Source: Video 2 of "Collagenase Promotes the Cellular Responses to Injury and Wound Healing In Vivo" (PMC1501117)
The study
The authors test what Clostridial (bacterial) collagenase does to keratinocyte proliferation and migration in culture, and to full-thickness skin wounds in miniature swine. For the motility assay, normal human epidermal keratinocytes are plated at confluence on matrix laid down by capillary endothelial cells, left to attach overnight, then scratched with a fire-polished Pasteur pipette to make a narrow wound and followed by time-lapse imaging.

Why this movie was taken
It is the treated condition. The matrix was digested with collagenase before plating, and collagenase plus the growth factor HbEGF were in the medium. A companion movie shows cells on untreated matrix. This is a single greyscale transmitted-light view with no fluorescent marker described; the scratch runs across the field between two cell sheets. No clock or scale bar is visible in the first and last frames, and the frame interval is not stated. Identification rests on the file number and the caption list.

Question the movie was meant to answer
How do keratinocytes at and behind the wound edge behave after scratching under this treatment, and does the gap change over time?

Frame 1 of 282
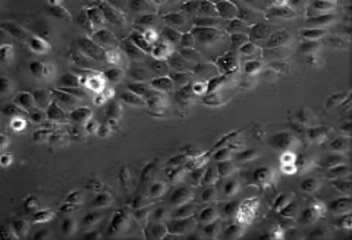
Two sheets of human epidermal keratinocytes have just lost their neighbours along a scratch, and most cells at the new edges have not yet advanced into the gap. Behind each edge the cells still form a cobblestone epithelium, with closely apposed borders in many places. The margins are ragged, with crumpled or torn-looking cells, as expected soon after mechanical injury. One cell on the upper edge has a smooth, curved rim facing the gap, possibly an early lamellipodium.

In other keratinocyte wounds, a free edge triggers front-rear polarity: actin-driven lamellipodia push forward, integrins grip the matrix, and cell-cell junctions let leaders and followers move together. HbEGF activates the EGF receptor, which promotes both motility and division. Collagenase cleaves collagen in the endothelial matrix and may expose new adhesion sites or loosen old ones. Because both are present, this movie alone cannot separate their effects, and closure could combine crawling, spreading and proliferation.

Rounded, phase-bright cells are scattered over both sheets. The touching pair in the lower sheet could be daughters of a recent division, but loosely attached cells would look similar; the granular bright body nearby is probably a dying cell. The next frames should show whether the edges polarize and whether cells behind them follow.

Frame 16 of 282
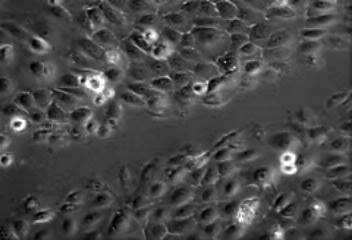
The keratinocytes show no detectable movement over this interval: both wound edges, the cobblestone borders behind them and the gap between them stay the same. The curved rim on the upper edge neither extends nor ruffles, so it still cannot be confirmed as an active lamellipodium. The touching rounded pair in the lower sheet neither separates nor flattens, which leaves open whether they are daughter cells.

This stillness should not be read as a biological delay before migration. Even the loosely attached, rounded cells and the granular, probably dying body hold exactly the same outline, although such cells usually jostle or bleb in living cultures. Probably the opening image is being held or repeated, or very little real time has passed. The interval therefore says nothing yet about how the edges respond to collagenase and HbEGF.

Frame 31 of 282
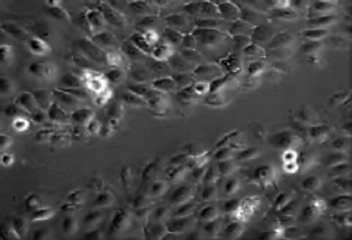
The two keratinocyte sheets begin to move toward each other. Cells behind the upper edge advance toward the gap while cells behind the lower edge advance the opposite way, each by about a tenth of a cell width or less. Stage drift would carry both sheets the same way, so this is an early sign of collective migration, probably integrin-anchored crawling coupled through cell-cell junctions. The step is too small to narrow the gap clearly, and the curved rim on the upper edge does not clearly extend.

Loosely attached cells change too. In the upper sheet, the small bodies around the brightest rounded cell rearrange into a more compact cluster. In the lower sheet, the granular body becomes more elongated and ragged, consistent with a dying cell blebbing or breaking up. The crumpled dark cell just behind the upper edge also changes outline, probably by contracting or blebbing.

The touching pair stays joined and rounded, with two more equal profiles. That fits late division but also a small tilt or focus change, and neither cell has begun to flatten. All this arrives in one early step, followed by stillness, which supports the earlier suspicion of held images.

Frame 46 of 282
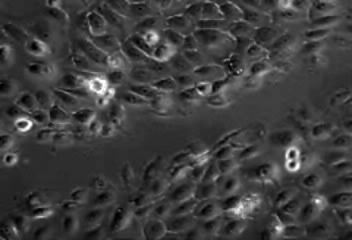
The keratinocyte sheets take a second step toward each other, again with the cells behind each edge moving in opposite directions. The lower sheet moves about twice as far as the upper, a tenth of a cell width, so its cells are probably crawling more effectively or are less held back.

At the upper edge, a small rounded cell loses its circular outline and becomes angular between its neighbours, probably by spreading or being squeezed as they shift. At the lower edge, a thin curved outline beside the elongated cells is clearer, possibly a flat lamella reaching over the matrix. Sharper cell borders in both sheets suggest a focus change, so neither this outline nor the borders prove new protrusion or tighter junctions.

The touching pair now presses together into one figure-eight outline, still rounded. This is compatible with daughter cells but does not confirm division. The bright cluster in the upper sheet compacts further, and the granular body becomes more diffuse, as expected of disintegrating cells.

All this again arrives in one early step followed by stillness, strengthening the case for held images; the pauses are not cellular rest.

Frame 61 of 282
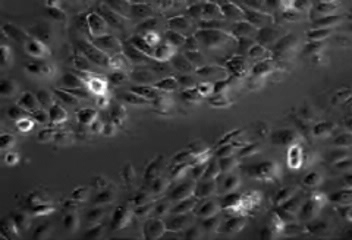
The touching keratinocyte pair in the lower sheet tightens its contact: the figure-eight waist fills out, leaving two dark profiles inside one smooth oval rim. Cells that adhere this way lose the cleft between them as contact-zone tension falls and junctions, probably cadherin-based, spread along the interface. Newly divided epithelial daughters often do this, but a cleavage furrow that regresses, two loosely attached cells sticking together, or a slight tilt would look similar. Neither cell has flattened onto the matrix.

At the upper edge, the small angular cell becomes more compact again, so its earlier shape was probably transient squeezing or contraction rather than the start of spreading. The crumpled cell nearby takes on a fuller, rounder outline, suggesting it is still active. The thin curved outline at the lower edge fades, weakening its reading as a lamella.

The sheets continue to converge. The pair and the granular body, well behind the lower edge, are carried toward the gap, while upper-sheet cells move the other way. The gap changes little in one such step. Again one early step is followed by held images.

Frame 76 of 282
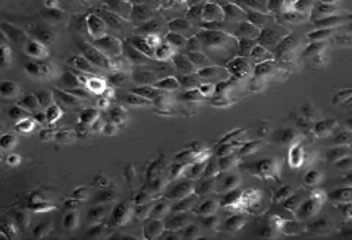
The keratinocytes are reshaping at and behind the wound edge while both sheets keep inching toward the gap. Followers in the lower sheet have by now travelled about half a cell width and its front about a quarter; the upper margin has moved less, so any narrowing is still slight. At the upper margin, a thin, faint border now runs farther along the front beyond the cell bodies. It could be a flat lamella, pushed out by actin and anchored by integrins, but sharper focus and a brighter background would also make it easier to see.

Behind that margin, the crumpled cell becomes broader and more polygonal, with bright granules, so it is probably recovering its contacts rather than collapsing. Farther along the same sheet, one rounded cell turns lens-shaped with pointed ends, as if gripping its surroundings, while a neighbour narrows behind a bright border, probably contracting.

The touching pair loses its two even profiles and symmetric rim. Tilting, early flattening or further merging could explain this; division remains unconfirmed. These changes again come in one early step, followed by held images.

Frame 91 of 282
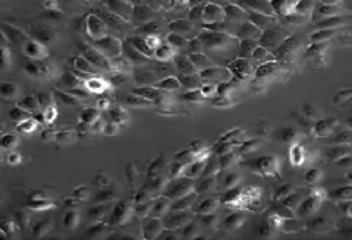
A keratinocyte just behind the upper wound edge rounds up: the cell that had narrowed behind one bright border loses its angular corner and becomes a compact oval with a bright rim all round. It has probably drawn in its spread margins by cortical contraction and loosened its matrix grip, leaving thin strands that may be retraction fibres. Entry into mitosis, which HbEGF could favour, would look like this, but so would detachment or early death; chromosomes are not resolved.

Nearby, the brightest rounded cell becomes elongated and pointed, and the small body at its side is no longer separate, perhaps a retracted bleb or a fragment that moved. The crumpled edge cell has a clearer polygonal outline, consistent with continued recovery.

The touching pair again shows two profiles and a slight waist, which weakens my earlier suggestion of early flattening. The lower front moves a little farther into the gap, with its followers close behind. The upper margin is uneven: one stretch creeps forward while the stretch below the brightest cell stays put. Again, one early step precedes held images.

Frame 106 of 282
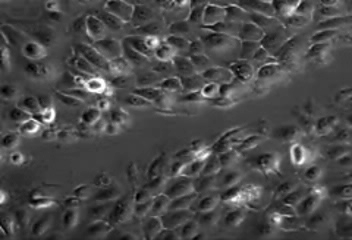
A rounded keratinocyte behind the upper wound edge loses its full bright rim and becomes a one-sided crescent. It presses closer to its bright neighbour, and thin strands now converge between them and the adjoining cells. This reversal weakens my earlier suggestion of mitotic entry: cells usually stay round until division, so fluctuating contraction and partial reattachment fit better, though tilt could contribute.

The small rounded cell at the upper margin swells into a larger oval, perhaps by beginning to spread or swelling before death. The brightest cell loses its points and rounds up, with small bodies again beside it, consistent with repeated contraction and blebbing.

Along the lower front, cells look longer and the front moves slightly farther into the gap. Actin-driven lamellae are possible, but sharper focus would also reveal such borders. Near the wide end, part of a bright rounded cell comes into view beside the lower margin. The touching pair again lacks two clear profiles, so division remains doubtful. Cells behind both edges keep converging, although the wide part of the gap has narrowed very little; one early step again precedes held images.

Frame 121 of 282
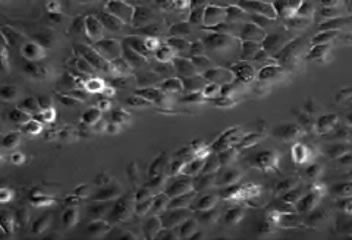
The keratinocytes keep changing shape at the wound margins while the sheets continue their slow convergence. At the upper edge, the small cell that had swollen into an open oval becomes smaller, more angular and less evenly bright-rimmed. This reversal argues against my earlier suggestion of sustained spreading or swelling before death; repeated cortical contraction and relaxation, or squeezing by neighbours, fits better. Beside the brightest rounded cell, a small body becomes rounder and more distinct, probably a bleb or an attached fragment.

In the lower sheet, the touching pair takes on a boxier, uneven outline with no clear cleft and no flattened margin, so division is still unsupported. At the front nearby, the elongated cells fill out into a broader, better-defined profile and sit farther into the gap, now about a third of a cell width ahead of where they began. Thin borders in the upper sheet fade at the same time, so focus may contribute to the clearer profile, though not to the advance. Again, one early step is followed by held images.

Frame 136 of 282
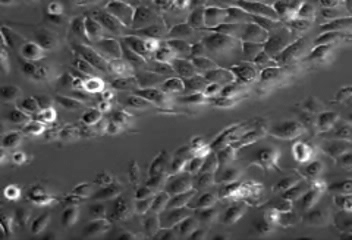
A rounded keratinocyte beside the lower wound edge shifts along the margin by about half its own diameter while its attached neighbours barely move that way, so this is cell displacement and not field drift. It had been only partly in view and now shows a whole, evenly bright rim, as expected of a weakly anchored cell rolling or being carried. Nothing indicates that it crawls: it has no flattened leading margin.

At the upper edge, the small, repeatedly changing cell loses much of its bright rim and lies darker among its neighbours, perhaps flattening again. Farther back, a pale granular cell becomes a distinct rounded body, through either rounding or better focus. The touching pair becomes one irregular ring with small bumps along its rim, more suggestive of cortical blebbing than of two daughters spreading.

Along the lower front, broad cells and thin borders stand out more clearly, partly through focus because borders sharpen in both sheets. The front has nevertheless kept moving, and the open part of the gap is now about a tenth narrower than at the start. One early step again precedes held images.

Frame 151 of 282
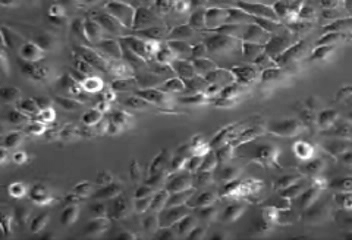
A weakly anchored keratinocyte at the lower wound edge keeps moving along the margin, now closer to its attached neighbour, which holds its place. Its bright rim dims and becomes less even, perhaps as it begins to settle onto the matrix, though tilt would look similar. Without a flattened leading margin, rolling or being tugged fits better than crawling.

The touching pair in the lower sheet smooths into a single, nearly round ring as the small bumps disappear. Blebs retracting under a tightening actin cortex could do this, and the lack of two daughter outlines further weakens completed division. At the upper edge, the small changeable cell loses more of its bright rim for a second step, which modestly supports flattening. Beside the brightest rounded cell, a small body shifts position around it, so it is probably a loosely tethered bleb or fragment.

The lower front advances again, and its opposing movement against the upper sheet has made the open part of the gap roughly a seventh narrower than at the start, with more narrowing where the two margins already lay closest. The wound is still open. Again, held images follow one early step.

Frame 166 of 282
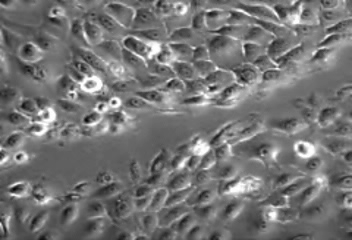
The rounded keratinocyte that had been shifting along the lower wound edge now appears to be gripping the matrix. Its round, bright-rimmed outline becomes a pointed lens lying along the margin, beside a neighbour that holds its place, and its travel stops. Integrin adhesions and actin protrusions probably pull the cortex out, which supports my earlier suggestion that it was settling. It may yet round up again, as other cells here have.

In the upper sheet, an attached cell beside a bright cluster shows the opposite tendency: it gains a bright rim along its length and bulges into a thick oval, probably contracting and partly lifting. Nearer the edge, a small body becomes a distinct, bright-rimmed sphere, perhaps a released bleb or fragment.

The touching pair remains one thick ring, without daughter outlines. Borders and nuclei sharpen across both sheets, so focus contributes to the clearer fronts. The lower front nonetheless steps farther into the gap while cells behind the upper edge press toward it; one early step again precedes held images.

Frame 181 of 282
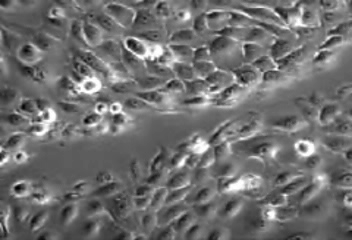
The keratinocyte settling at the lower wound edge relaxes its grip without leaving: its pointed end draws in and it becomes a rounder oval. Its rim stays thinner and dimmer than when it was shifting freely, and it remains against its neighbour, so cortical contraction has probably pulled back a protrusion while some integrin adhesions hold. Collagenase-altered matrix could weaken such adhesions, but this movie cannot test that.

In the upper sheet, the cell beside the bright cluster continues rounding for a second step, now a thicker, smoother oval with a nearly complete bright rim. Sustained contraction or detachment fits; mitotic entry is possible, but no chromosomes are resolved. Small knobs on the adjoining cluster look like blebs. Nearby, the pale granular body loses its outline, perhaps disintegrating or leaving focus.

At the upper edge, two small bright spheres now lie side by side after one shifts toward the gap; they could be fragments or loosely held cells, and the shift is not evidence of crawling. The touching pair stays one ring. The attached lower front advances again and the gap continues to narrow slowly, and one early step again precedes held images.

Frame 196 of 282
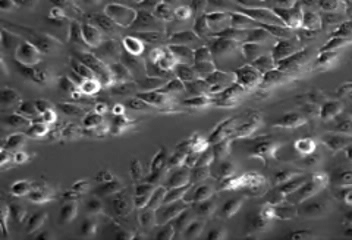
A keratinocyte in the upper sheet goes on rounding: the thick oval beside the bright cluster becomes a smooth, compact body with an unbroken bright rim and a clear space separating it from the cluster. Three successive steps in one direction suggest sustained cortical contraction and loss of adhesion, unlike the reversals elsewhere. Mitotic rounding remains possible, but without visible chromosomes so does detachment before death. The cluster loses its brightness and knobs, opening into dim, granular rings, as if blebs retracted or dying cells flattened or broke up.

At the lower edge, the cell that had drawn in its end is slightly more lens-shaped again and touches its broader neighbour, so the contraction was probably brief and its adhesion is holding. A small bright sphere appears beside the brightest rounded cell, probably another bleb or fragment.

The touching pair remains one ring, now slightly notched. The attached lower front keeps advancing, and the open part of the gap is now about a quarter narrower than at the start; one early step again precedes held images.

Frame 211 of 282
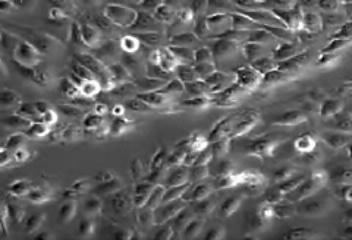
The rounded keratinocyte in the upper sheet goes on contracting: its oval becomes nearly circular, with a thick, unbroken bright rim. A fourth step in the same direction fits strong cortical tension with little remaining adhesion. It could still be mitotic, but no chromosomes or cleavage furrow are visible, so detachment remains equally possible. The adjoining cluster turns angular and brighter again, so last time's dim rings did not mark steady disintegration.

At the lower edge, the cell that settled beside its broader neighbour loses more of its bright rim and lies lower against it. This continues a gradual loss of rounding since it stopped travelling, probably through new integrin adhesions.

The touching pair remains one ring with a small knob on its rim, perhaps a bleb, and no daughters emerge. The elongated lower front cells move farther in, and the margin of the upper sheet that had long stayed put also begins to edge forward, so both sides now contribute to narrowing the gap. One early step again precedes held images.

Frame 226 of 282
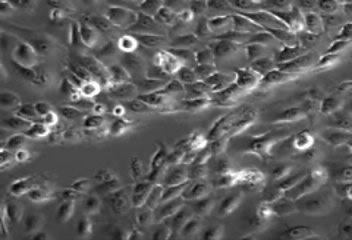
The touching pair in the lower sheet, which has looked like one rounded keratinocyte for several steps, becomes asymmetric. Its ring opens on the side facing the gap, leaving a bright crescent around dark contents and a small dark bulge at the opening. A bleb enlarging where the actin cortex has weakened could do this, as could local re-attachment or a tilt. No cleavage furrow or daughter outlines appear.

The rounded cell in the upper sheet stays spherical but looks slightly wider, so its progressive contraction has probably stopped. It could be held in mitosis or simply detached. The adjoining cluster draws its separate bright body into one coarse, granular mass, more like dying cells compacting than cells re-spreading.

Along the lower front, the elongated cells merge into a smoother, continuous profile, and flat, faint cell outlines reach across more of the strip at the narrow end of the wound, leaving little clearly bare matrix there. Sharper borders in both sheets help to reveal them. The front has really advanced, however: the open part of the gap is now nearly a third narrower than at the start. One early step again precedes held images.

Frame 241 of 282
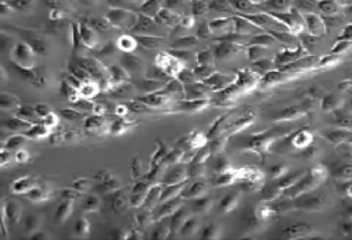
The touching pair in the lower sheet, now a single rounded body, reseals its outline: the opening toward the gap closes, the dark bulge is gone, and the bright rim becomes angular around irregular dark contents. This reversal fits a bleb drawn back by a rebuilt actin-myosin cortex better than division or lasting re-attachment, though tilt could contribute.

Nearby, a flat keratinocyte behind the lower front shows a longer curved rim, possibly an actin-driven lamella or ruffle spreading over the matrix. It lies within the sheet, so even if real it does not itself carry the edge forward. The elongated front cells lose their smooth, continuous profile, but the lower front as a whole still moves into the gap and the upper margin still edges toward it, so collective advance continues even where individual outlines fluctuate.

The bright body at the lower margin compacts, as does another deeper in that sheet, probably through continued contraction or dying. The rounded upper cell stays spherical without a furrow. One early step again precedes held images.

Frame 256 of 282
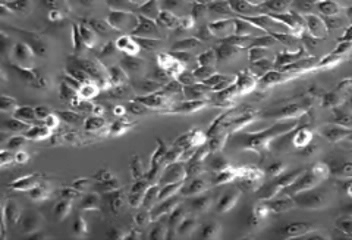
The rounded keratinocyte in the upper sheet appears to divide. In one step its single sphere becomes two joined lobes of similar size, each with its own dark interior and a pinched waist between them. A contractile actin-myosin ring at the cell's equator would produce this constriction. Its gradual rounding, long spherical phase and cleavage form the ordered sequence expected of mitosis, so my earlier alternative of detachment before death now looks less likely. A very large bleb could look similar, and chromosomes remain unresolved; two daughters flattening into the sheet would settle it. HbEGF may favour such divisions, but one event cannot show that.

At the lower edge, the compact bright cell stretches again into a pointed lens, probably strengthening its adhesion. Borders and nuclei sharpen across both sheets, so part of the clearer fronts may reflect focus. Both sheets still converge: the lower front steps forward and the open part of the gap is about a third narrower than at the start. Held images follow.

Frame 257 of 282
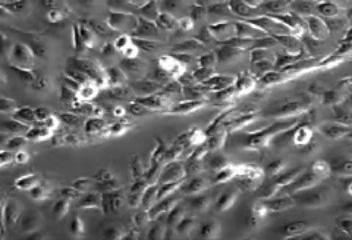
The dividing keratinocyte in the upper sheet goes further through cleavage: its two joined lobes are now two rounder bodies of similar size, each with its own bright rim and dark interior, meeting at a narrow waist. This fits an actin-myosin ring closing between daughters, and it strengthens the case for division over one large bleb. The pair has also pivoted slightly, as weakly attached mitotic cells can. Neither daughter has flattened, so completed separation and return to the sheet remain unproven.

At the lower edge, the cell that had stretched into a pointed lens draws in its ends and becomes a shorter, bright-rimmed oval, another turn of its grip-and-contract cycle. Within the lower sheet, the flat cell's curved rim shortens, so my earlier lamella was at most a transient ruffle. The bright cluster near the dividing cell becomes smoother and more compact, probably contracting or dying. The sheets take another small step toward each other, of the same size as before, so division behind the edge does not visibly speed or slow the advance.

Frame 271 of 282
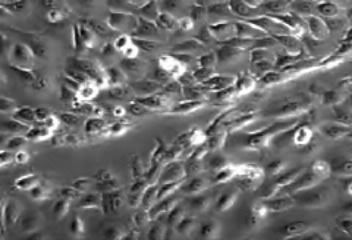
The keratinocytes do not visibly change over this interval. The two lobes of the dividing cell in the upper sheet stay joined at the same narrow waist, so neither final separation nor flattening of the daughters can be confirmed. The compact oval cell at the lower margin also neither stretches nor rounds further. Because even the loosely attached cells, which changed at nearly every earlier step, keep exactly the same outlines, this is probably another held image and not a pause in cleavage or adhesion.

The wound is not equally open along its length. A broad, flat cell with a visible nucleus lies close against the bright upper margin at one end, while bare matrix still separates the sheets at the other. The closed end lies where the margins converged over the earlier steps, so the close apposition probably comes from lower-sheet cells advancing and spreading across the scratch; this interval itself adds no advance.

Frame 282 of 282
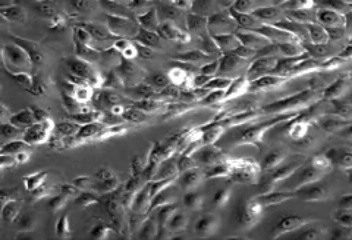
Keratinocytes make by far their largest change of the movie, and the wound closes much further. Cells behind both edges jump three to five times farther than in any earlier step, and shapes change across the whole field, so more real time has probably passed between these two images than between earlier ones; a sudden burst of migration cannot be excluded but is less likely. At the narrow end the margins now meet or nearly meet, with spindle-shaped cells of the lower sheet lying directly beneath a smooth, bright upper margin. The remaining wedge at the other end is about half its starting width. Crawling and elongation on integrin adhesions could do this without division. The field also sharpens, which exaggerates the change in borders.

In the upper sheet, one lobe of the dividing cell darkens, loses its rim and sends thin extensions toward its neighbours, while the other stays spherical. Uneven respreading of daughters fits, supporting division without settling it. The nearby bright cluster rounds into a ringed sphere with a small appendage. In the lower sheet, an arched rim beside the granular bright cell suggests a lamella or ruffle, but sits behind the front. The rest of the interval is held images.

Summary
Human keratinocytes close this scratch by moving as connected sheets, while loosely attached cells repeatedly round, bleb or re-grip. The sheets converge from the first change onward: cells behind the upper edge and cells behind the lower edge move in opposite directions at every step, so field drift cannot explain it. The lower sheet moves about twice as far as the upper. By frame 151 the open part of the gap is about a seventh narrower than at frame 1, by frame 257 about a third, and by frame 282 about half; at one end flat cells fill the strip between frames 181 and 256, and the margins meet or nearly meet by 282. Actin-driven protrusion, integrin grip and junctional coupling probably power it. One upper-sheet cell rounds (frames 152-211), cleaves (242-257) and partly respreads (282), probably a division. The movie holds 19 separate images, each repeated for about 15 frames, and the last step probably spans a longer real interval; without a clock, speeds are unknown.

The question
The movie answers much of it. Under collagenase plus HbEGF, keratinocytes at and behind the edge move into the gap, and it clearly shrinks, though unevenly. Frames 1, 76, 151, 226 and 282 show this best. Edge cells become longer and many align along the wound, but individual lamellipodia are not convincingly resolved. Migration and spreading appear to dominate, since only one probable division was followed. In the companion movie on untreated matrix the gap keeps its width over 26 images, so closure is a feature of the treated field. This is one field each with unstated intervals, and the movie cannot tell collagenase from HbEGF.

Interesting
1. Followers move farther than the fronts. By frame 257 the granular body, well behind the lower edge, has travelled nearly two cell widths, against about one or less for the lower front; cells behind the upper edge likewise crowd up to a front that advances less. This could mean that followers crawl actively and compress the edge. In HaCaT keratinocyte sheets, HB-EGF raises traction at the edge and extends active traction into the bulk (PMC13290391), which would fit. I am confident of the movement, not its cause. Test with cell tracking, traction-force imaging and E-cadherin blockade.

2. Front cells turn parallel to the wound. By frame 282, spindle-shaped cells and a smooth upper margin replace the ragged edges. Crowding from behind, a contractile actin cable, or guidance by grooved matrix could do this. Confidence is moderate for the alignment, low for the mechanism. Test with live actin and myosin imaging, myosin inhibition and matrix staining.

3. Two touching rounded cells become one ring (frames 1, 76, 151) that stays rounded to the end. Failed cytokinesis, fusion, engulfment or overlap in projection are possible; in human hepatocytes, late furrow regression makes binucleated cells (PMC11090133). Confidence is low. Test with membrane and histone reporters in three-dimensional time-lapse, plus a death marker.

